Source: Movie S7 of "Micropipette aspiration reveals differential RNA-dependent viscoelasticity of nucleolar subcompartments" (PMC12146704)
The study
The authors probe the material properties of the nucleolus and its nested compartments in nuclei isolated from stage V-VI frog oocytes into mineral oil, mainly by micropipette aspiration, and test what RNA contributes by degrading it with RNase A.

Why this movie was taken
It is the RNase A condition of a nucleolar fusion assay; a separate movie shows the untreated condition. Oocytes were incubated with Latrunculin A (2 µg/ml, 1 to 2 h) to disrupt the nuclear actin meshwork that normally holds nucleoli apart. The nucleus was then isolated and injected with RNase A before imaging. NPM1-RFP (magenta) labels the granular component (GC), the outer compartment; FIB1-eGFP (green) labels the dense fibrillar component (DFC), inside it. The innermost fibrillar center has no label of its own. No micropipette is used here. Single panel, point-scanning confocal, one frame every 4 s; printed clock in min:s, from 00:00 to 05:24. Scale bar 20 µm.

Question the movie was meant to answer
After RNase A treatment and actin disruption, how do the DFC and GC behave over time, in shape, number and contacts, and how quickly does any change happen?

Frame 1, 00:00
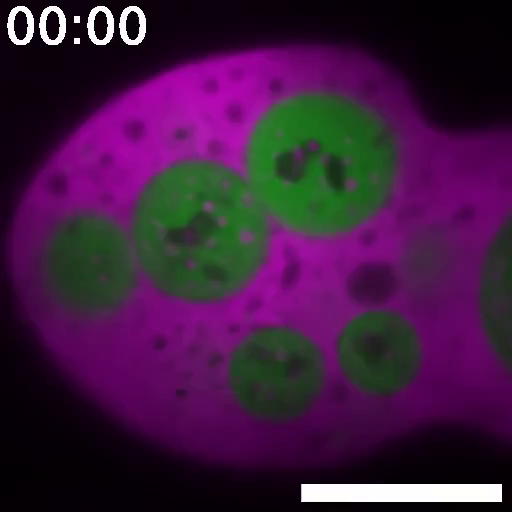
The granular component (GC), marked by NPM1-RFP, here forms one very large body, more than 40 µm across and running out of the field, with fibrillarin-rich dense fibrillar components (DFCs) nested inside it. In a working oocyte nucleolus, rRNA is transcribed at the border of the fibrillar center and DFC, processed in the DFC, and assembled into ribosomal subunits as it moves out through the GC. Nuclear actin keeps the many nucleoli apart. With actin disrupted they can meet, and RNase A tests whether RNA sets how readily each compartment flows and fuses.

The system has probably already coarsened before filming. The GC narrows to a broad, concave-sided waist, as expected if nucleoli are partway through merging, though squeezing or an irregular resting shape could look similar. The DFCs are smooth and nearly circular, about 8 to 15 µm wide, suggesting liquid-like bodies rounded by interfacial tension. Three lie in a row, almost touching, yet each keeps its own boundary. They enclose NPM1-containing droplets, probably trapped GC, and pockets lacking both markers, which could be fibrillar centers or vacuoles. Similar unlabelled voids dot the GC. One frame cannot show whether the neighbouring DFCs will fuse, or how fast.

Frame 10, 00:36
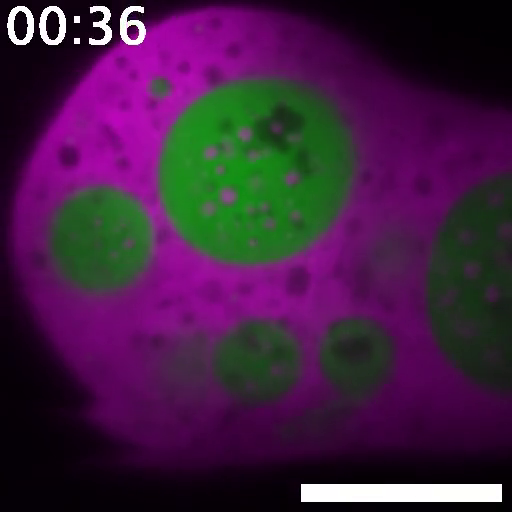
Two neighbouring DFCs fuse like liquid droplets. Their contact has already opened into a neck about 7 µm wide by 00:04 and 12 µm by 00:08; by 00:16 the shared body is a smooth oval, and by 00:32 it is nearly round, about 20 by 18 µm. Its elongation decays with a time constant of roughly 8 s, and its size is close to that expected if both volumes were pooled. Interfacial tension probably drives the rounding, with little elastic resistance. In this study's untreated movie, two DFCs only about 4 to 5 µm across join but are still elongated more than 40 min later. The speed here therefore fits RNase A removing an RNA-dependent network, although these are different nuclei.

Flow mixes the contents: one unlabelled pocket breaks up and disappears from the plane, while NPM1 droplets persist as rounded inclusions. The third DFC stays separate, and its GC gap widens from about 0.5 to 2 µm as the fusing pair draws together away from it, so drainage there has been set back.

The GC relaxes more slowly. Its waist broadens and a large DFC moves inward with it, supporting an ongoing merger. The small new DFC probably drifted into focus.

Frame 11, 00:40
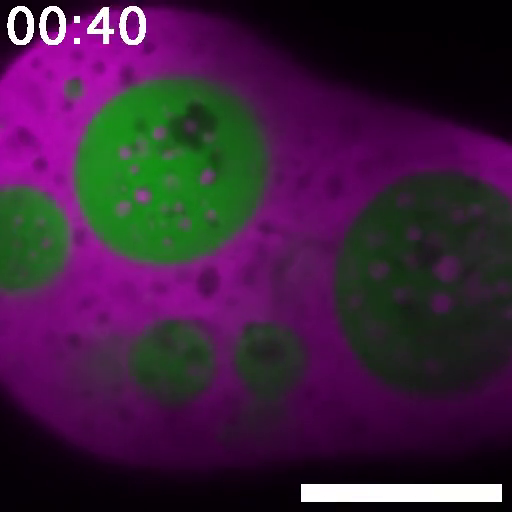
The fused DFC has essentially finished relaxing. It stays nearly round at about 19 µm, and its NPM1 droplets and large unlabelled pocket keep almost the same relative positions, so the flow that accompanied fusion has largely died away. The shared leftward jump of every body is a shift of the field, not transport within the nucleolus.

That shift exposes more of the DFC in the deeper GC, which is about 22 µm tall, larger than the fusion product. Its smooth outline and many NPM1 inclusions could come from earlier fusions that trapped GC, though the movie does not show its origin. Relative to the fused DFC it moves only about half a micrometre closer, perhaps carried by slow GC flow, and a wide GC layer still separates them.

The third DFC remains unfused across its much thinner gap, and the lower pair also stay apart. Being close is therefore not enough for immediate fusion: draining the intervening GC probably takes longer than rounding after contact.

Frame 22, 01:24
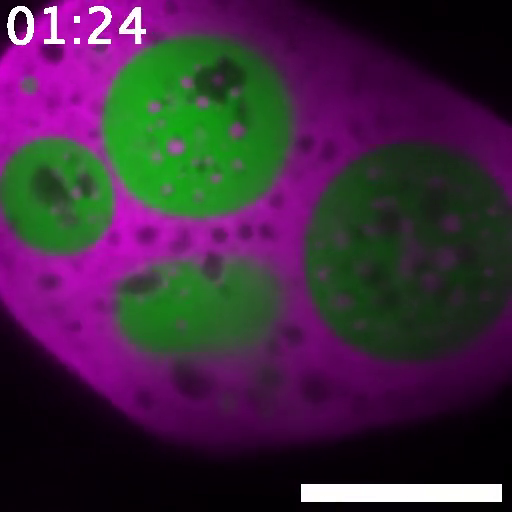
A second DFC coalescence probably occurs low in the GC. At 01:16 NPM1-rich GC still separates two fibrillarin-positive bodies there; by 01:20 a broad bridge makes them a dumbbell about 20 µm long, and by 01:24 one smooth oval, about 17 by 10 µm, spans the gap, with unlabelled pockets along its upper edge. An out-of-focus body overlapping in depth could look similar, because the focal plane shifts through this region, but a dumbbell shortening into an oval favours fusion. These are probably not the lower pair seen at the start: those two blurred out from about 00:44, and the joining bodies then came into plane beside and over them. How long they had been close before joining is therefore unknown.

The GC itself keeps relaxing: its concave upper waist has become nearly straight. The first fusion product and the largest DFC approach by roughly 4 to 5 µm, measured against each other, strengthening the idea that flow in the merging GC carries DFCs together. The third DFC remains separate, although its GC gap thins from about 2 to less than 1 µm. The first fusion product stays round and its inclusions barely rearrange, so its internal flow remains slight.

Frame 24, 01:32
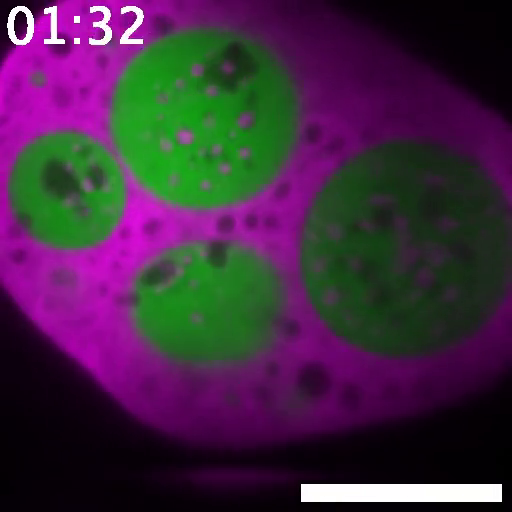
The second DFC pair is now rounding, as expected if the low, elongated body came from fusion, which makes simple overlap in depth less likely. Its long axis shortens from about 16 to 15 µm while its short axis widens from 10 to about 12 µm, and the intermediate shape at 01:28 shows steady relaxation within 8 s. Fibrillarin signal also becomes more even across it. Interfacial tension is probably pulling the merged DFC toward a sphere, at a pace similar to the first fusion. Its cross-section grows somewhat, so a focus change probably contributes too.

The two unlabelled pockets stay distinct at its upper edge but draw about 1 µm closer, consistent with internal flow as the body shortens. Small NPM1 droplets persist inside.

The rounding DFC and the largest one now have only about 1.5 µm of GC between them. The third DFC still has a thin GC film separating it from the first fusion product, so neither contact has become a fusion yet.

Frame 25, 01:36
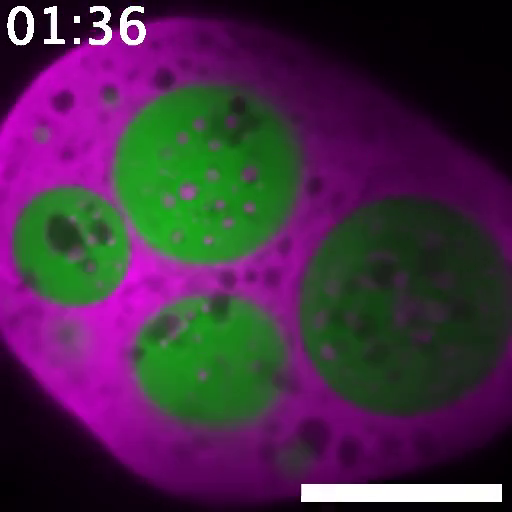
The second DFC fusion product keeps rounding: its short axis widens from about 12 to 13 µm while its long axis holds near 15 µm. Interfacial tension probably drives this, but widening without shortening means its cross-section also grew, so a small focus change likely contributes and 4 s cannot give a clean relaxation rate. Its two upper pockets stay separate. Unlabelled voids that sat just outside its left and right flanks now indent or overlap its margin, perhaps because the spreading DFC has reached them, though the focus change could produce the same view.

The GC layer between this DFC and the largest one stays near 1.5 to 2 µm, with too little change in 4 s to show drainage. The third DFC still holds its narrow boundary with the first fusion product, which stays round with its NPM1 droplets in nearly the same arrangement. The shared downward jump is a field shift; it reveals a smooth, convex upper end of the GC, as expected for a tension-shaped liquid. Faint small fibrillarin bodies there probably came into focus.

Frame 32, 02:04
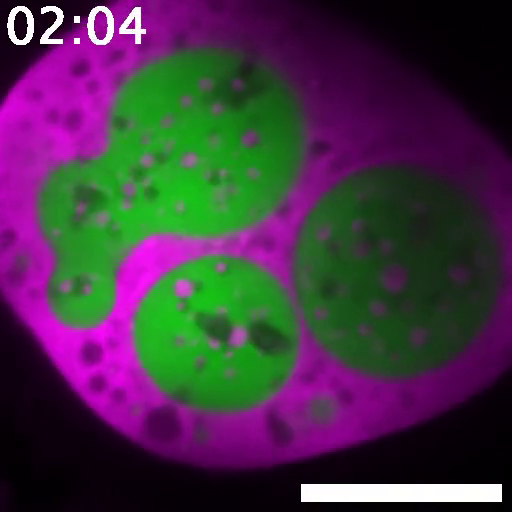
Long GC drainage now gives way to fast coalescence: the third DFC, held apart for about two minutes, joins the first fusion product, and a smaller DFC joins its far side. Both boundaries are still visible at 02:00, yet by 02:04 fibrillarin is continuous through necks roughly 9 and 6 µm wide. Once the films rupture, interfacial tension probably drives neck growth within seconds. The near-simultaneous openings may be linked, with the first merger deforming the third DFC and pressing out the second film, though coincidence is possible. NPM1 droplets stay intact near the wider neck.

The small DFC sharpened gradually as focus shifted, so its appearance is not new assembly. The second fusion product is now nearly round, about 16 µm across, supporting liquid relaxation, although focus also enlarges its cross-section and alters which inclusions are visible. It crowds the largest DFC, but a very thin boundary remains, so they have not fused.

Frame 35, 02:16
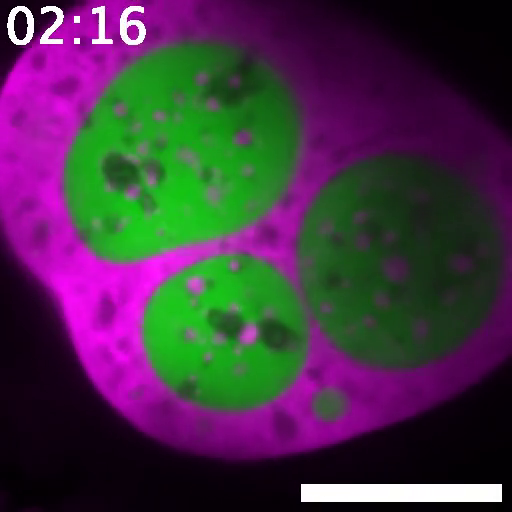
The three joined DFCs collapse into one rounded droplet within about 12 s, the behaviour of a low-viscosity liquid pulled together by interfacial tension. Both necks are nearly erased by 02:08, and the chain shortens from about 32 µm to a 26 by 21 µm oval by 02:16. Its one flattened to slightly concave side faces the second fusion product, so relaxation is incomplete. Fibrillarin, dimmer in the two smaller bodies at first, evens out, suggesting that their contents mix, although focus may contribute. The third DFC's unlabelled pocket and several NPM1 droplets are carried inward without dissolving.

The retracting DFC drags the surrounding GC. A nearby round void stretches and moves roughly 4 µm toward it, while the adjacent GC surface becomes indented. The GC therefore yields to flow, and the dent still deepening at 02:16 fits its slower relaxation.

The second fusion product and the largest DFC barely change and remain separated by a thin boundary.

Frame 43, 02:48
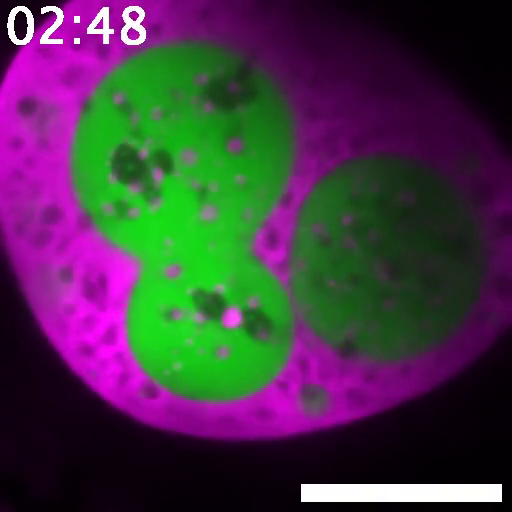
The rounded three-DFC product now coalesces with the second fusion product. A GC film about 1 µm thick still separates them at 02:44, but by 02:48 fibrillarin is continuous through a neck about 11 µm wide. This again fits slow drainage followed by rapid, tension-driven opening. The upper DFC first lost its concave face, becoming convex there by 02:28 and nearly round by about 02:36, which may have helped thin the film. The new body is still a dumbbell about 36 µm long. NPM1 droplets and unlabelled pockets remain within their original lobes, so whole-body mixing has barely begun.

The GC's dented outer surface straightens over about 20 s and is convex by 02:48, showing viscous recovery slower than DFC neck growth. An unlabelled void at the second product's lower margin now lies in the GC, either expelled or revealed there by a focus change.

The largest DFC stays separate across its very thin boundary, so prolonged closeness still does not guarantee fusion.

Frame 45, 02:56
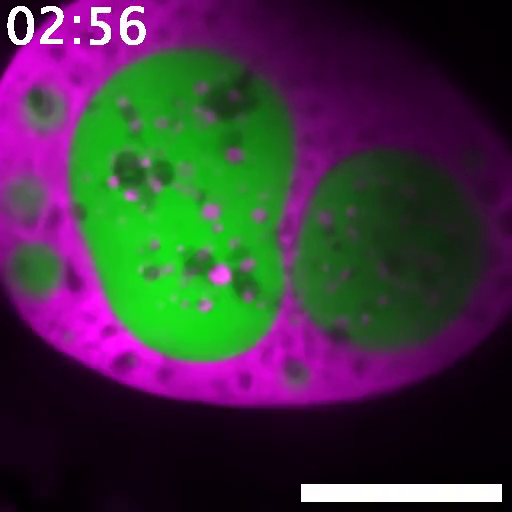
The dumbbell-shaped DFC is rapidly relaxing into one droplet. Its neck widens from about 11 to 16 and then roughly 19 µm, while its length falls from about 36 to 31 µm. The slowing neck growth fits interfacial tension losing drive as curvature evens out. Only a shallow concavity remains, on the side facing the largest DFC.

The smaller lobe's inclusions move about 4.5 µm closer to the upper pockets but largely keep their arrangement, so flow carries them as a group with little mixing between lobes.

The GC yields to this retraction: its lower surface follows the shrinking end and flattens, keeping a layer about 4 µm thick beneath it. The film beside the largest DFC thickens to roughly 1 µm as the lobe pulls back, probably undoing some drainage and delaying fusion there.

Three small fibrillarin-positive bodies sharpen gradually in the opposite GC flank, more likely brought into plane by flow or a focus shift than newly assembled.

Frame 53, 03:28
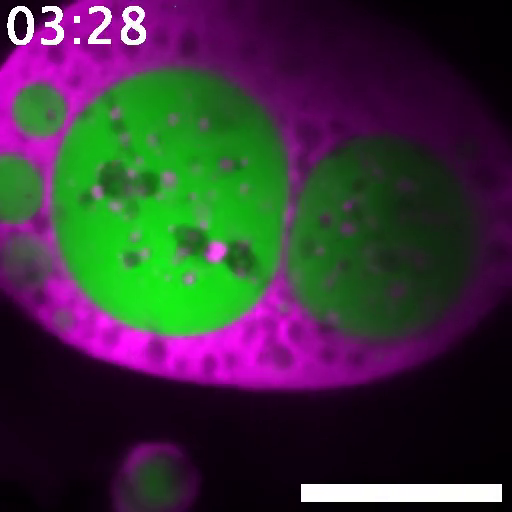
The four-part DFC finishes most of its relaxation: its length falls from about 31 to 28 µm by 03:08, then only to about 27 µm by 03:28, with a width near 23 µm. The slowing fits interfacial tension losing drive as curvature evens out. The concavity facing the largest DFC fills to a nearly flat face.

The GC film there thins again to roughly half a micrometre or less, so the earlier retreat delayed drainage only briefly. A flattened face would slow drainage further, since GC must escape sideways from a broad, narrow gap, which may explain why these DFCs remain separate.

Within the merged DFC, the lower NPM1 droplet and its flanking pockets persist, moving only slightly toward the other lobe's pockets. The large upper pocket fades gradually, either breaking up or leaving the plane.

Two small flank DFCs sharpen while a third blurs, supporting a focus shift or rotation. Below, a separate nucleolus, an NPM1 rim around a fibrillarin core, comes into view; it has not contacted the large GC.

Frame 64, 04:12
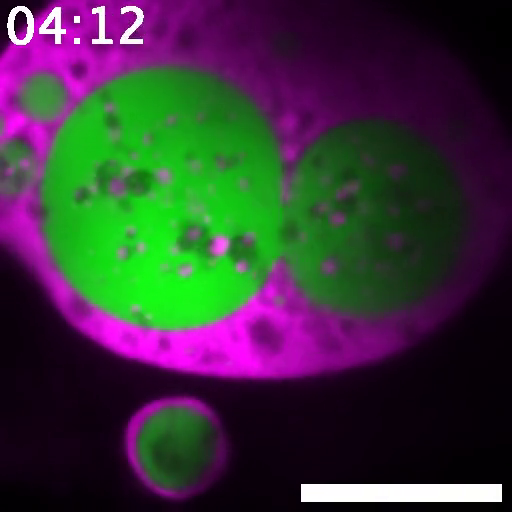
The last large film fails: after more than two minutes pressed close, the largest DFC begins to coalesce with the four-part DFC. A thin GC line still separates them at 04:08, but by 04:12 fibrillarin spans a contact about 7 µm wide, flanked by sharp GC cusps. The flattened face probably slowed drainage, as suspected, and once the film ruptured interfacial tension opened the neck within a single 4 s interval. An unlabelled pocket sits at the junction. The fibrillarin signal steps down across it, but NPM1 in the neighbouring GC dims in the same direction, so the step is probably optical and says little about mixing.

Before this, the four-part DFC rounded only slightly, to about 26 by 24 µm, and its inclusions kept their arrangement, so internal flow was weak.

The separate nucleolus becomes a complete NPM1 shell around a DFC, and its gap to the large GC narrows from about 6 to 3 µm. It drifts closer, though focus also enlarges its cross-section, and the GCs do not touch. Two flank DFCs disappear and the GC flank becomes slightly concave, probably mainly from refocusing or rotation.

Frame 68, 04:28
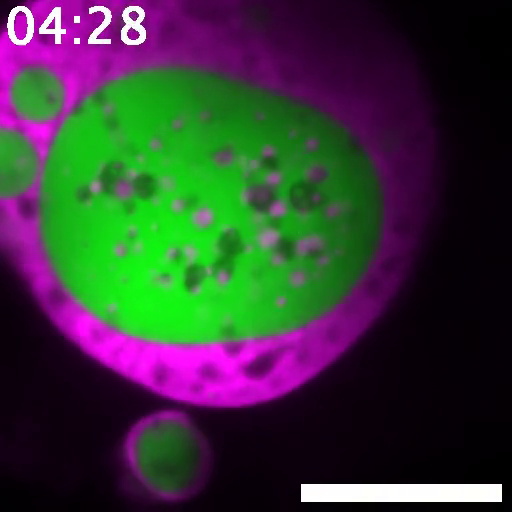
The five-part DFC is pulled together like a liquid droplet within 16 s of contact. Its neck widens from about 7 to 15 µm in the first 4 s, then to roughly 19 and 23 µm. Its length falls from about 42 to 34 µm, with the final 4 s contributing only about 1.5 µm. Only a flattened shoulder remains at 04:28, as interfacial tension evens out the curvature.

The former largest DFC's inclusions are carried inward, while the opposite pocket cluster hardly moves. The junction pocket enters the interior beside older pockets without dispersing. Fibrillarin becomes more even, which could mean mixing, but the retracting lobe also moves out of the dimmer part of the field, where NPM1 is weak too, so mixing is not shown.

The GC flows to accommodate this: its far end retracts more than 6 µm, its underside bulges, and a void there looks stretched. The bulge narrows the gap to the separate nucleolus to about 1 µm, without contact. The flank DFCs also remain separate.

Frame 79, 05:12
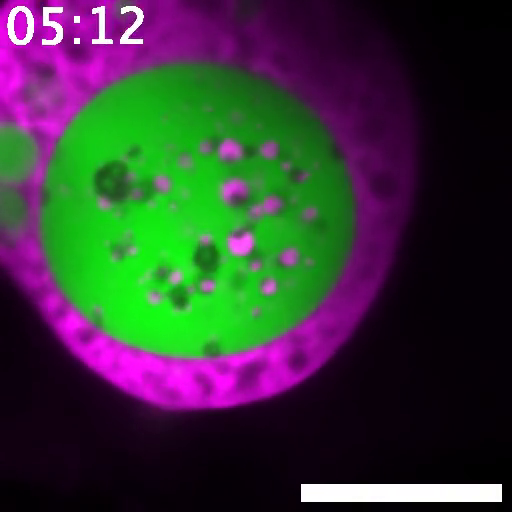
The five-part DFC settles into one nearly round droplet, as interfacial tension runs out of curvature to flatten. Its length falls from about 34 to 32 µm and its width grows from about 27 to 29 µm by 04:48, erasing the flattened shoulder, and then both barely change (about 31 by 29 µm at 05:12). Relaxation after this last fusion thus took roughly 30 to 40 s, mostly in the first 12 to 16 s.

Inside, the NPM1 droplets on the former largest DFC's side look larger and brighter, and several abut unlabelled pockets. Their number falls only slightly while their total area in the plane nearly doubles, although the DFC outline hardly changes. Coarsening alone would redistribute NPM1 rather than add it, so rotation or refocusing probably brought more droplets into plane; at one site a pocket seen at 04:28 gives way to a droplet with a pocket on its edge, and one flank DFC fades while another appears. The droplets stay demixed.

The GC follows more gently, its far end retracting about 2 µm more, and its stretched void becomes indistinct. The separate nucleolus blurs and leaves the plane without an NPM1 bridge forming. The GC margin nearby becomes slightly angular, so contact out of plane remains possible, but GC fusion is not shown.

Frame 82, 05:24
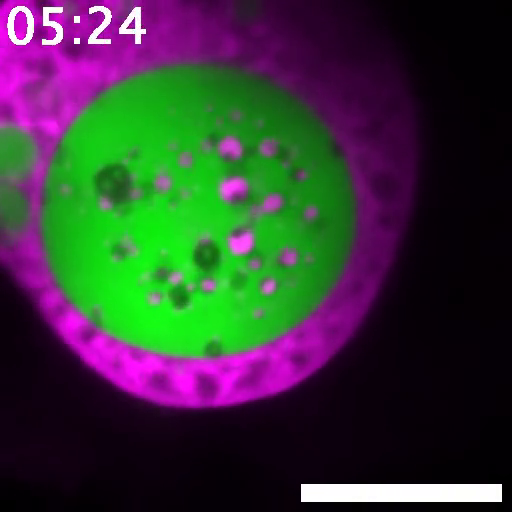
The five-part DFC has reached its resting shape: it stays about 31 by 29 µm, and its larger inclusions barely move, so interfacial tension has little curvature left to drive flow. The slight remaining oval may reflect confinement by the GC.

The GC still relaxes at its surface. Its angular lower margin becomes smoothly convex, consistent with tension, and gives no sign of a bridge to the separate nucleolus. Voids below the DFC sharpen, so a small focus change may contribute.

Inside the DFC, two small adjacent NPM1 droplets overlap and one slowly dims, but they already overlapped before this interval, so this is probably one leaving the plane; their coalescence is not shown. Other droplets remain partly wrapped around unlabelled pockets, suggesting that all three phases stay immiscible while sharing interfaces.

Two flank DFCs remain separate across roughly half a micrometre of GC. Overall, DFCs waited up to minutes for contact, then merged and rounded within tens of seconds, as liquids do. In the untreated movie of the same study, joined DFCs less than half as wide are still elongated after tens of minutes, which supports RNA loss as the cause without proving it.

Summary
Oocyte nucleoli are nested condensates: rRNA is made at the border of the fibrillar center and DFC, processed in the DFC and assembled into subunits in the GC. With actin disrupted and RNase A injected, one large GC already held many DFCs at 00:00, probably from earlier fusions. Two large DFCs joined by 00:04 and were nearly round by 00:32. A second pair, which had come into focus only shortly before, probably joined at 01:20. The third DFC and a small one joined the first product by 02:04, and this body fused with the second product by 02:48. The largest DFC joined by 04:12, and a single droplet of about 31 by 29 µm, built from at least seven DFCs, had settled by 05:12. Thin GC films delayed contact for up to minutes. Once they failed, interfacial tension probably drove each merger, mostly within 10 to 40 s. The GC flowed around the DFCs, dented and rounded more slowly. NPM1 droplets and unlabelled pockets stayed demixed inside the DFC.

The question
After RNase A and actin disruption, DFCs behave like liquids: they meet, form widening necks, round up and become fewer. Necks several µm wide open within one 4 s frame, and elongation then decays with time constants of about 7 to 19 s, slowest for the largest body (00:04 to 00:32, 01:20 to 01:36, 02:04 to 02:28, 02:48 to 03:08, 04:12 to 04:48). The GC also flows: its waist (00:00) broadens by 01:24, and its dent (02:16) is gone by 02:48. However, no separate nucleolus is seen fusing with it; the one nearby comes within about 1 µm at 04:28, then leaves the plane. In the untreated movie, DFCs also join, but slowly: a pair of bodies 4 to 5 µm across touches near 00:27 (h:min) and is still about 6 by 4 µm at 01:14. Larger bodies here round roughly a hundred times faster, which supports RNA as what stiffens or thickens the DFC. The movie answers clearly for DFC shape, contacts and speed, and partly for DFC number and the GC, because focus shifts. With one nucleus per condition it cannot prove that RNA loss is the cause.

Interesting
1. After RNase A, DFC fusion seems limited by GC drainage rather than by the DFC itself. The largest DFC waited over two minutes beside its neighbour, and each earlier merger could pull a waiting DFC away and thicken its film again (the third DFC's gap grew from about 0.5 to 2 µm by 00:36). GC viscosity, or a surface layer, may set the delay. Moderately sure, since contacts may lie out of plane. Test: fast 3D imaging of film thickness while varying GC viscosity.

2. NPM1 droplets sit inside the DFCs throughout, several partly wrapping unlabelled pockets, whereas untreated DFCs show mainly unlabelled pockets. They could be GC trapped during earlier fusions, or NPM1 separating out once RNA is lost. Their apparent growth by 05:24 is not good evidence of coarsening, because their total area in the plane also nearly doubles, as a focus shift or rotation would cause. The wrapping is fairly clear; the origin and the pockets' identity are unknown. Test: label fibrillar centers (UBF or Pol I) and DNA, and track volumes in 3D from the moment RNase A is added.

3. DFC-inside-GC layering survives repeated fusion, even in the small separate nucleolus (04:12). Protein interactions may maintain the layers with little RNA. Confident in the layering, unsure of the cause because residual RNA was not measured. Test: RNA staining, inactive RNase A, and purified NPM1 and fibrillarin droplets with or without RNA.

